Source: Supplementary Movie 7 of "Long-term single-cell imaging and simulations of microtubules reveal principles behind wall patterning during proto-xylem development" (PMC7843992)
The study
The authors use Arabidopsis seedlings in which dexamethasone activates VND7, making hypocotyl epidermal cells trans-differentiate into proto-xylem. They combine live imaging and simulations to study how the cortical microtubule array is rearranged into bands separated by gaps.

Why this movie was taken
It is part of the examination of microtubule nucleation in induced cells, focused on band edges, where single events are easier to see. The cell expresses mCHERRY-TUA5 (microtubules, magenta) and GCP3-GFP (a component of the γ-tubulin nucleation complex, green). Left panel: microtubules; middle: GCP3; right: merge. The broad magenta areas are microtubule bands and the dark area between them is a gap. Grey lines may mark polymerizing microtubules and arrowheads GCP3 foci. Spinning-disc imaging; the printed clock runs from 0 to 150 s over 31 frames, about 5 s apart. The length of the white scale bar is not stated for this movie.

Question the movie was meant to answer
In an induced cell, how do individual microtubules and GCP3 foci at the band edges behave over time, in position and in orientation?

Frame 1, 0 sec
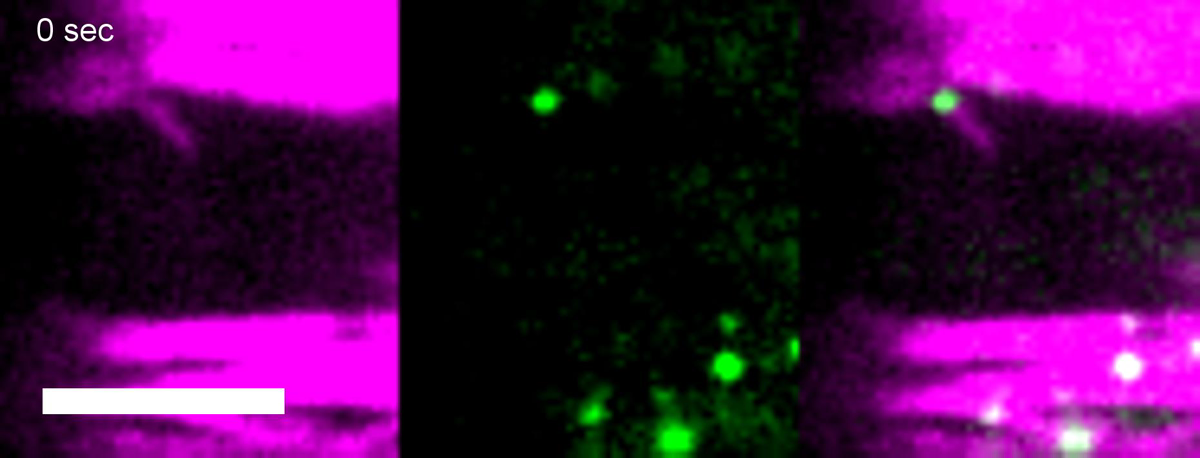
This VND7-induced epidermal cell has sorted its cortical microtubules into dense bands, which in proto-xylem guide cellulose synthase to lay down secondary wall thickenings, with a gap between them. A plant cell has no centrosome, so it builds this array from dispersed γ-tubulin complexes, marked here by GCP3. From other work, these complexes are most active when docked on existing microtubules, where they start a daughter either along the mother or as a branch at roughly 40°. Nucleation therefore tends to copy the array: parallel daughters would reinforce a band, whereas branches at its edge can send polymer into the gap. The movie asks which of these happens, and what becomes of the daughters.

At the start, banding is already well advanced: two tubulin-rich bands flank a gap almost free of microtubules and of strong GCP3 foci. Several foci sit within the lower band, as expected if microtubules recruit the complexes. One bright focus sits at the gap-facing edge of the upper band, and a short microtubule runs obliquely from it into the gap. This is probably a branch nucleated there, with its plus end leading away, but a single frame cannot show growth. Tubulin signal is saturated inside the bands, so parallel nucleation there would be hidden.

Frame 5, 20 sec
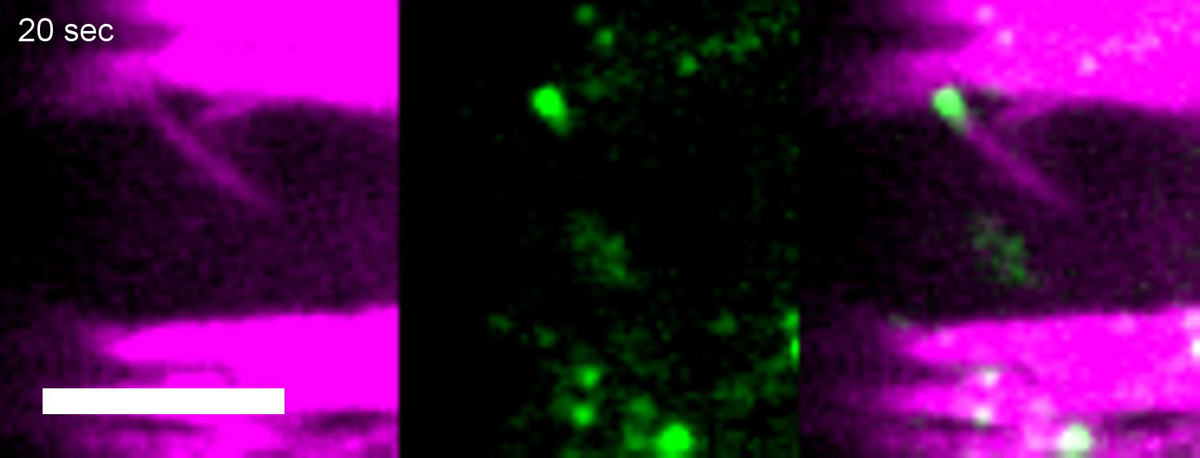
The upper band edge is exporting polymer into the gap: the oblique microtubule has more than doubled in length in 20 s, extending steadily and in a straight line. Its far end advances while GCP3 stays at its base, so the growing end is the free plus end and the complex probably caps the minus end. This strengthens the earlier reading of a branched nucleation, although the start was not recorded.

By 20 s the GCP3 signal at the base has stretched along the daughter, perhaps because a second complex has docked there. A faint strand also now joins this region to the band edge; it could be a new branch or a microtubule splaying from the band.

In the lower band, one focus appears and is lost within about 10 s, and a bright, stable one fades after 15 s, so docking there is reversible. The diffuse GCP3 patch in the gap has no matching microtubule and is probably unattached, cytoplasmic or out-of-focus protein.

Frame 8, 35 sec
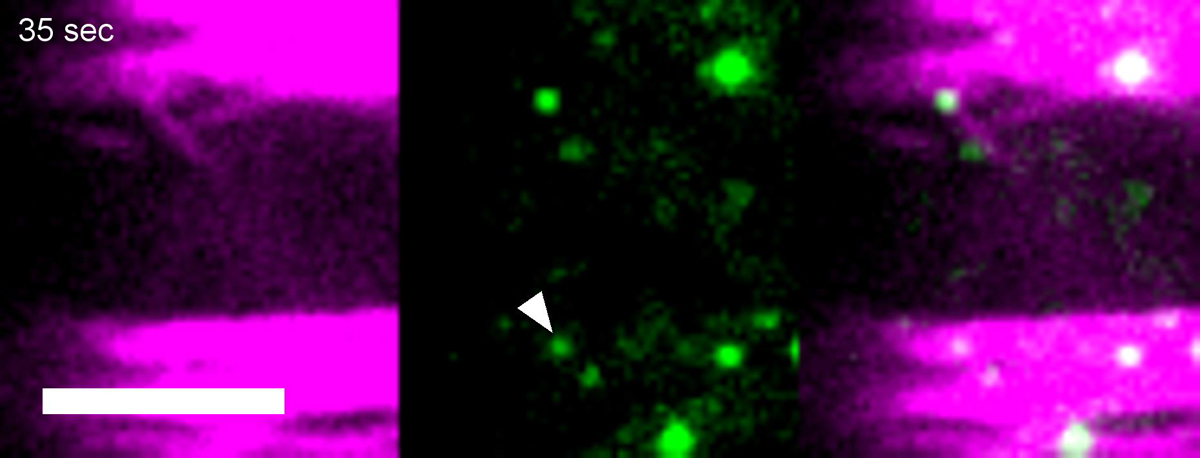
The daughter microtubule has switched from growth to rapid shrinkage, showing the dynamic instability that can keep the gap clear. It stalls around 20–25 s, changes little by 30 s, then loses about 30–40% of its length in the next 5 s. Loss is from the free plus end, while the base stays put with its GCP3 focus, so this is a catastrophe rather than release and minus-end depolymerization. The cause is not visible. In metaxylem pits, active ROP11 recruits MIDD1 and kinesin-13A to depolymerize microtubules locally (PMC4389349); a similar pathway is thought likely in proto-xylem gaps (PMC11811878).

The stretched GCP3 signal resolves into two foci, one at the base and a weaker one beside the daughter, supporting a second complex, although part of the first could have moved. No new branch is visible from it yet. A faint microtubule segment beside the base has no GCP3 focus, so its origin is unclear.

Recruitment continues within the bands: a very bright focus appears in the upper one by 30 s, and the arrowhead marks a newly docked complex near the lower band's gap-facing edge, with no daughter yet visible.

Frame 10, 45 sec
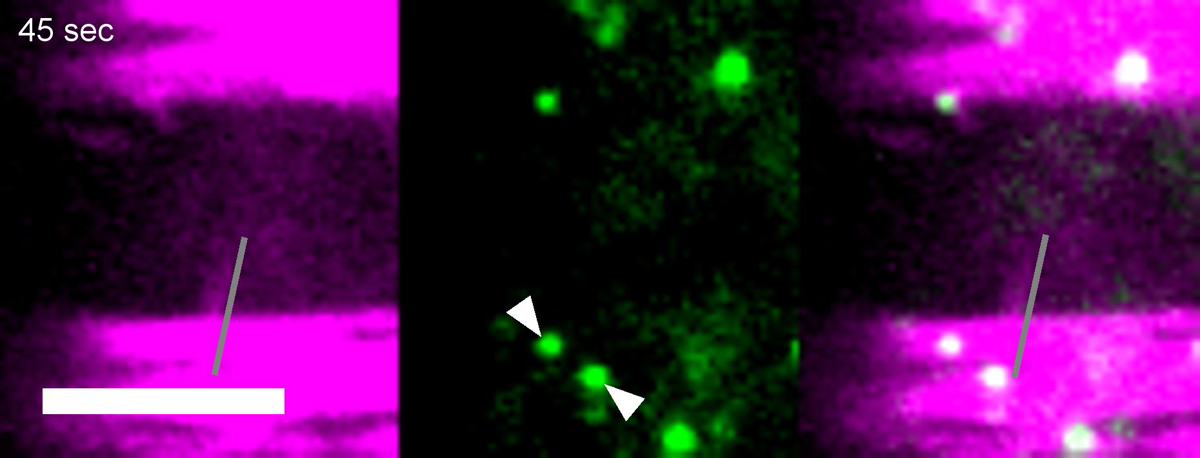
The first daughter microtubule has almost completely depolymerized back to the upper band, so this excursion leaves no lasting polymer in the gap. By 40 s only a stub remains, and by 45 s it is barely detectable. GCP3 stays at its base, so the complex can outlast its daughter, probably still docked on the mother microtubule. The weaker focus beside the daughter disappears by 40 s as the polymer next to it is lost, which suggests that it was bound to the daughter's lattice.

The lower band now appears to be sending out its own microtubule: faint tubulin signal crosses its edge beside the grey line, clearest at 45 s. The line runs steeply across the gap, well above the usual 40° branch angle relative to the band. Two marked GCP3 foci brighten nearby, the second mainly between 40 and 45 s. That one is the likelier origin, but saturated tubulin hides the base. A third, formerly bright focus disappears, again showing brief docking.

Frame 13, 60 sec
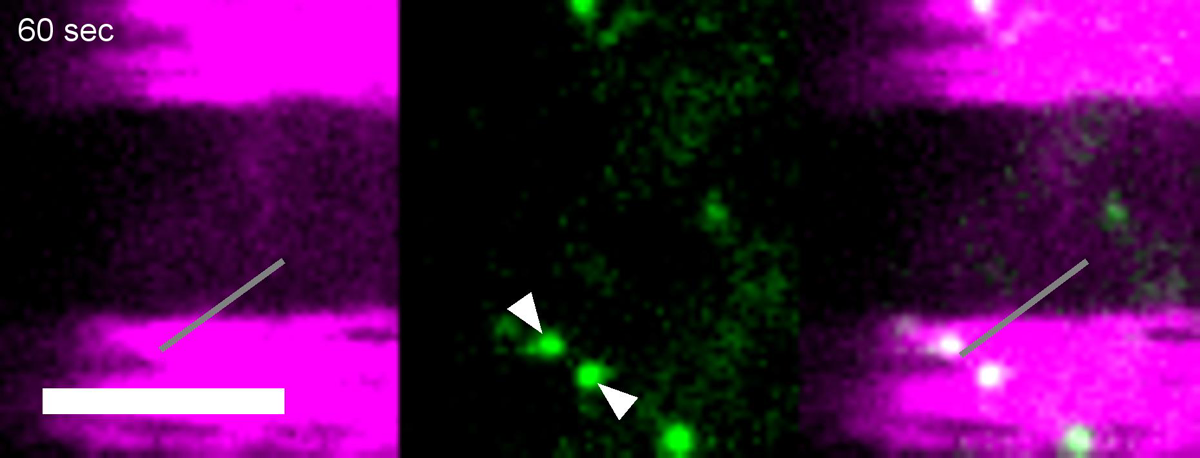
The lower band's new microtubule appears to change direction: the grey line keeps its steep angle to the band until 50 s, tilts to about 65° by 55 s, then lies at about 35° by 60 s, with little change in length. If it tracks one microtubule, the polymer is swinging, probably because its gap-spanning part is poorly anchored to the cortex and can be pushed by cytoplasmic movement. Tubulin supports the steep strand at 50 s but is too faint to confirm the shallow angle at 60 s. The line's base also shifts toward the more edge-proximal marked focus, so a second microtubule taking over is possible, although at 50 s the visible strand still pointed back toward the deeper focus. Both foci persist throughout.

The upper half of the gap now holds a second faint strand, probably a microtubule from the upper band. It lies at about 50° to the band at 55 s and is much steeper by 60 s, so weak anchoring may not be peculiar to the lower microtubule.

The upper band loses the complex that had capped the first daughter: it dims at 55 s and is gone by 60 s, well after its microtubule. The very bright focus vanishes too, without an evident daughter. A weak focus in the gap, seen only at 60 s, cannot yet be called docked.

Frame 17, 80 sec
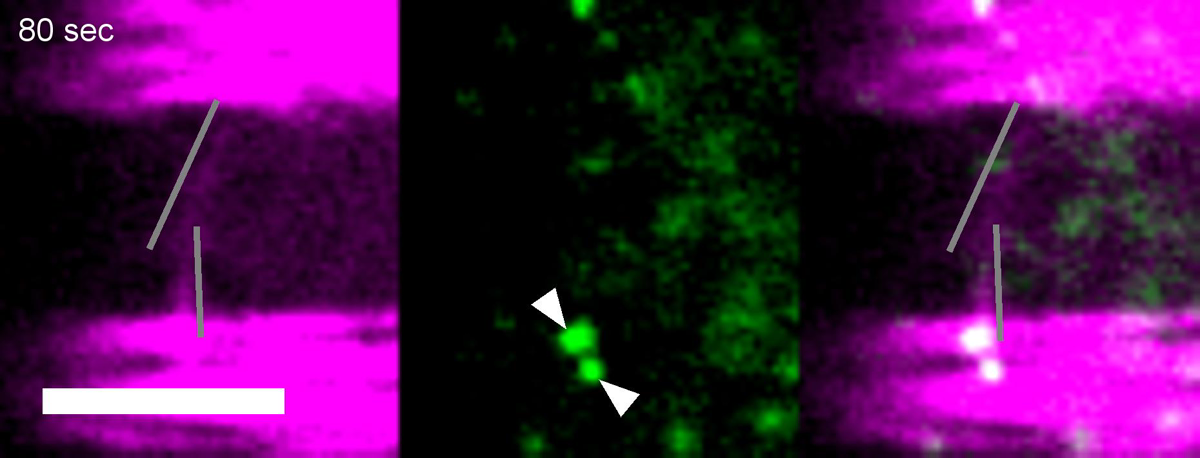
The lower band's gap-spanning microtubule swings upright and meets a microtubule from the opposite band. Its guide line stays near 35° at 65 s, where tubulin is too faint to verify the angle, becomes almost perpendicular to the band by 70 s, tilts slightly past perpendicular, then settles close to perpendicular by 80 s. From 70–75 s tubulin itself shows a steep strand leaving the edge above the paired GCP3 foci. This fits a polymer tethered near its base but weakly attached to the cortex; replacement by another microtubule between frames remains possible.

From the upper edge, a marked short microtubule at 65 s gives way to a much longer, oppositely tilted one at 70 s. That jump far exceeds the first daughter's growth, so a swing into focus or a different microtubule is likelier. By 80 s its faint strand reaches down to the lower one. Only a weak, brief GCP3 signal lies near its base.

The edge-proximal GCP3 focus, almost stationary until 65 s, moves mainly along the band by about a tenth of the gap width by 80 s, approaching its neighbour and ending beneath the lower strand. A deeper focus in the same band keeps its place until it fades at 80 s, so this is movement of the complex, not of the whole cortex. On the way it merges with a weak focus that appeared at 65 s, suggesting clustered complexes, not necessarily new nucleation. Pulling by the microtubule or movement of the mother could carry it.

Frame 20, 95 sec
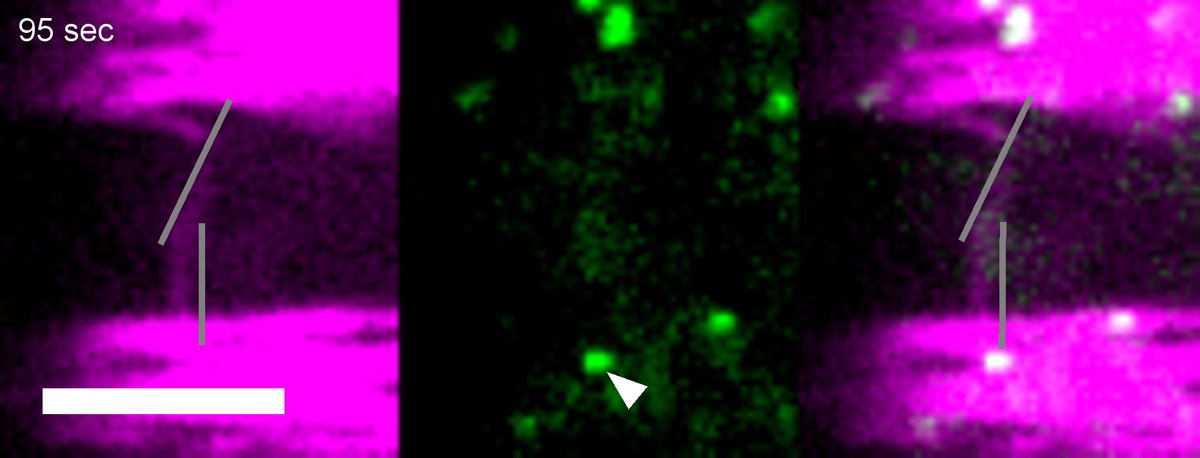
The microtubules from the two bands have joined across the gap, and both stop swinging. From 85 s their tubulin forms one continuous track from edge to edge; the lower part stays almost perpendicular to its band and the upper part steeply oblique through 95 s. Because the bases lie in opposite bands, plus ends growing away from them would overlap head-on, so this is probably a temporary anti-parallel bundle, as the authors also interpret it. Tubulin alone cannot exclude a single microtubule crossing the gap. Mutual support would explain why two poorly anchored polymers now hold their direction.

While the pair is joined, the deeper marked GCP3 focus creeps toward the gap edge by about 5% of the gap width between 80 and 95 s. A pull from the bundle on the docked complex is a likely cause, but force is not measured here. The edge-proximal focus dims by 90 s and is gone by 95 s, while the lower strand persists. Losing that complex therefore did not end the microtubule: either the deeper focus is its origin, or it was freed from its nucleation site, which katanin does in other Arabidopsis cells (PMC8211667).

Further along this edge, diffuse GCP3 signal gives way to a compact focus by 95 s, and another brightens within the upper band, without an evident daughter from either. A shallow strand also splays from the upper edge without a clear GCP3 focus, probably a microtubule peeling off the band.

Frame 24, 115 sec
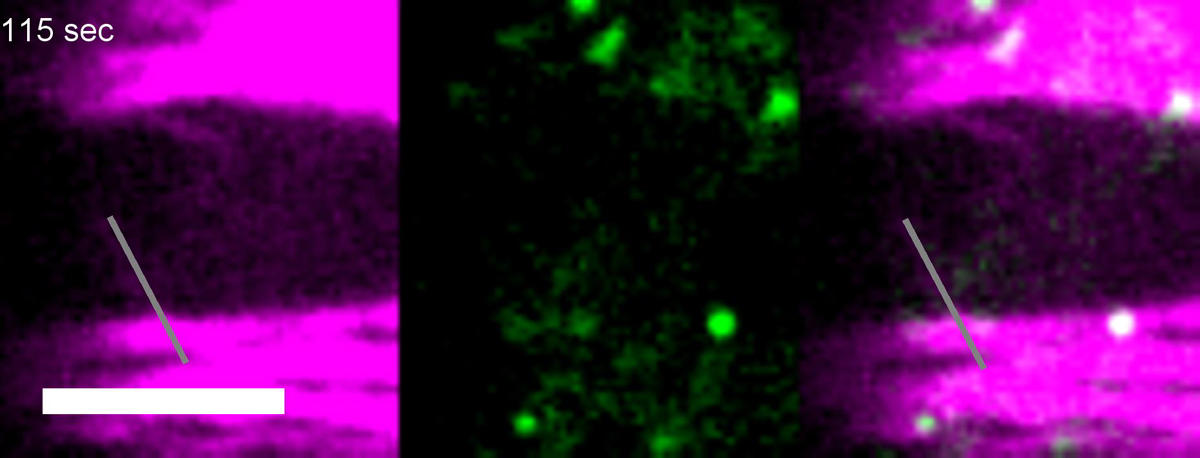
The bundle across the gap comes apart, and the lower band's microtubule starts to swing again before losing its remaining marked GCP3 complex. The continuous tubulin track is broken by 100 s. The upper guide line then drops to about 30° from its band, with no tubulin visible along it, and is absent at 105 s, so the fate of that microtubule is unknown. The lower line leans from perpendicular to about 50° by 105 s, then recovers to about 60°. That swinging stopped during the contact and resumed after it suggests that bundling, not cortical anchoring, had held the microtubule steady.

The deeper GCP3 focus stays bright through 105 s while edging slightly closer to the gap, drops sharply by 110 s and is gone by 115 s. Faint tubulin still lies along the guide line at 110 s and, less certainly, at 115 s, so the microtubule may briefly outlive its complex, unlike the first daughter, whose complex outlived it. The line's base also shifts along the band between 110 and 115 s, as expected if it is no longer tethered there. Severing near the base, perhaps by katanin, could release it, but a replacement microtubule is not excluded.

The splayed strand at the upper edge fades by 115 s, through shrinkage, re-bundling or leaving focus. The compact focus farther along the lower edge persists without a visible branch.

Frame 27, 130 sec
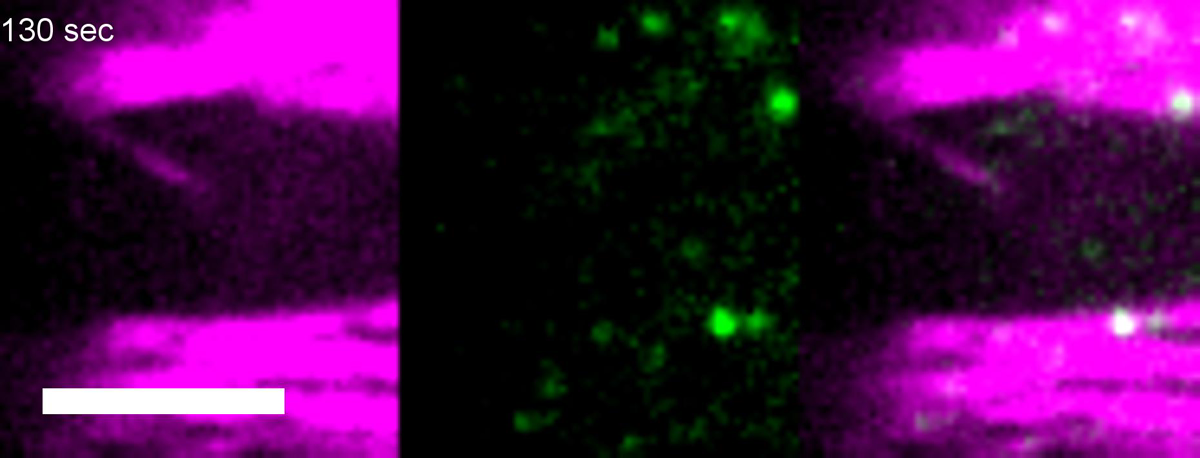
The lower band's gap-spanning microtubule is probably gone. Its guide line leans back to about 55° from the band, shifts slightly along the edge through 125 s, then disappears by 130 s with no tubulin strand left there. It may have depolymerized, rejoined the band or left focus, but it leaves no visible polymer in the gap.

The upper band, meanwhile, sends out a new oblique strand, absent at 120 s, faint but already long at 125 s and sharper by 130 s, at roughly 30° to the band. That angle is compatible with branching, but its sudden length and lack of a compact GCP3 focus at its base favour a microtubule peeling from the edge or swinging into focus. Diffuse GCP3 signal near its tip at 125 s largely disperses by 130 s, so it is probably unattached protein.

At the lower edge, the stable complex persists and gains a weaker neighbour by 130 s, while a focus deeper in that band fades. No daughter is visible from the pair.

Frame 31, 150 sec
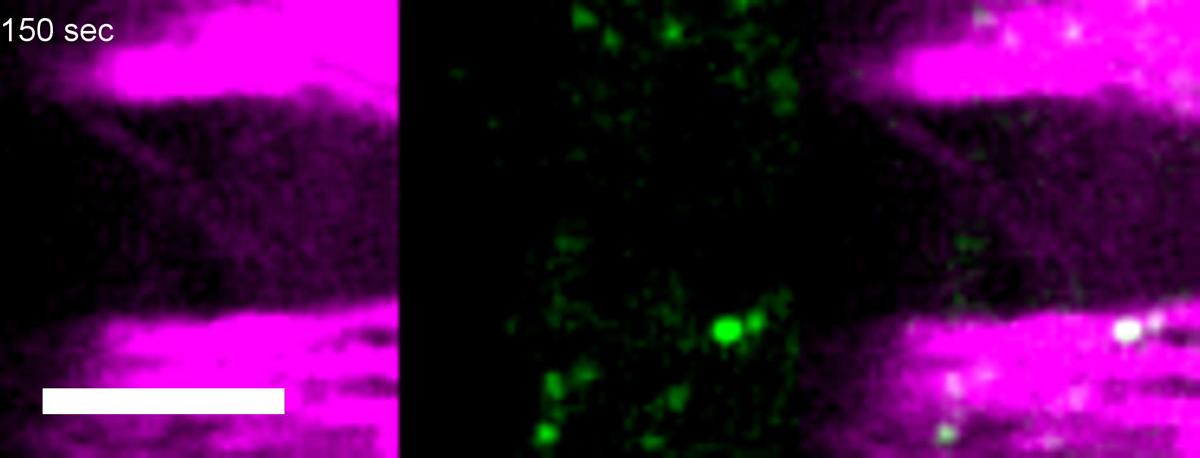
The upper band's last excursion into the gap also seems to be failing. Its oblique strand extends slightly by 135 s, holds through 140 s, then fades along its length, leaving only a faint, shorter trace by 150 s. It stays at roughly 30–35° to the band, unlike the lower band's swinging microtubule. The modest extension fits plus-end growth, but fading along the whole strand points to it moving out of focus, perhaps with some shrinkage. No compact GCP3 focus appears at its base, so its origin stays unresolved.

GCP3 residence still varies. The bright focus at the upper edge dims by 135 s and is gone by 140 s, whereas the main complex at the lower edge remains bright and its neighbour peaks around 135–140 s before weakening. Two foci become established deeper in the lower band, with no resolvable daughters.

Over 150 s, the bands persist and gap polymer proves transient, even where microtubules from the two bands briefly joined. The first daughter gives the clearest link to a GCP3 focus; the lower microtubule's link is probable, since its early strand pointed toward a marked focus.

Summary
With no centrosome, this VND7-induced cell relies on dispersed γ-tubulin complexes, which usually dock on existing microtubules, so nucleation tends to follow the bands. Both bands persisted for 150 s, while polymer entering the gap proved transient. At 0 s a short oblique microtubule projected from a GCP3 focus at the upper band's edge. It roughly doubled in visible length by 20 s, stalled, was shrinking from its free end by 35 s and was almost gone by 45 s, while its GCP3 stayed until about 55 s. From about 45 s the lower band sent out a steep microtubule that appeared to change angle repeatedly until, at 80–95 s, it joined a strand from the upper band in a continuous track across the gap, probably a temporary anti-parallel bundle. Both then held their direction. The track broke by 100 s, the lower microtubule swung again, its last marked GCP3 focus was lost by 115 s, and it was no longer marked at 130 s. A long upper strand, present by 125 s, faded by 150 s. Dynamic instability therefore helps keep the gap sparse, probably alongside re-bundling and movement out of focus.

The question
The movie answers this partly. Individual microtubules leave the band edges obliquely or steeply, and none is seen to persist in the gap. The first daughter kept its base and orientation while its free end grew and shrank (0–45 s). The lower microtubule apparently swung between about 35° and past perpendicular (50–75 s), held still while joined to the opposite one (80–95 s), then leaned again (100–125 s). GCP3 foci turn over, lasting from about 10 s to over a minute. Most keep their place, but both marked foci moved: the edge-proximal one mainly along the band by over a tenth of the gap width (65–85 s), the deeper one toward the gap by about a tenth (75–105 s). The first daughter is most clearly tied to a focus, although its initiation was missed; the lower microtubule probably arose at the deeper marked one. The 35° position and the latest orientations rest largely on guide lines over faint tubulin, and saturated bands hide parallel nucleation.

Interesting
1. A GCP3 complex remained after its daughter had depolymerized (45–55 s). It might nucleate again, or be inactive and awaiting release. The persistence is fairly certain; its meaning is not. Faster imaging with unsaturated tubulin and an end marker such as EB1 would reveal renucleation.

2. The lower microtubule swung when alone and was steady when joined to its partner, and marked GCP3 foci shifted as the two met and stayed joined. Bundling may replace missing cortical attachment and pull on nucleation complexes. The joined track and the shifts are fairly certain; bundle polarity and force are not, and replacement by another microtubule could mimic swinging. Imaging EB1 in the gap, cutting the bundle with a laser while tracking GCP3, and slowing streaming with an actin inhibitor would test this.

3. A weaker GCP3 focus lay beside the first daughter in the gap and disappeared as that polymer shrank (35–40 s). Complexes may follow microtubule lattice, so losing gap polymer would also remove potential nucleation sites. Confidence is low from one event. Measuring docking and loss at many growing and shrinking gap microtubules, against a randomized control, would test it.

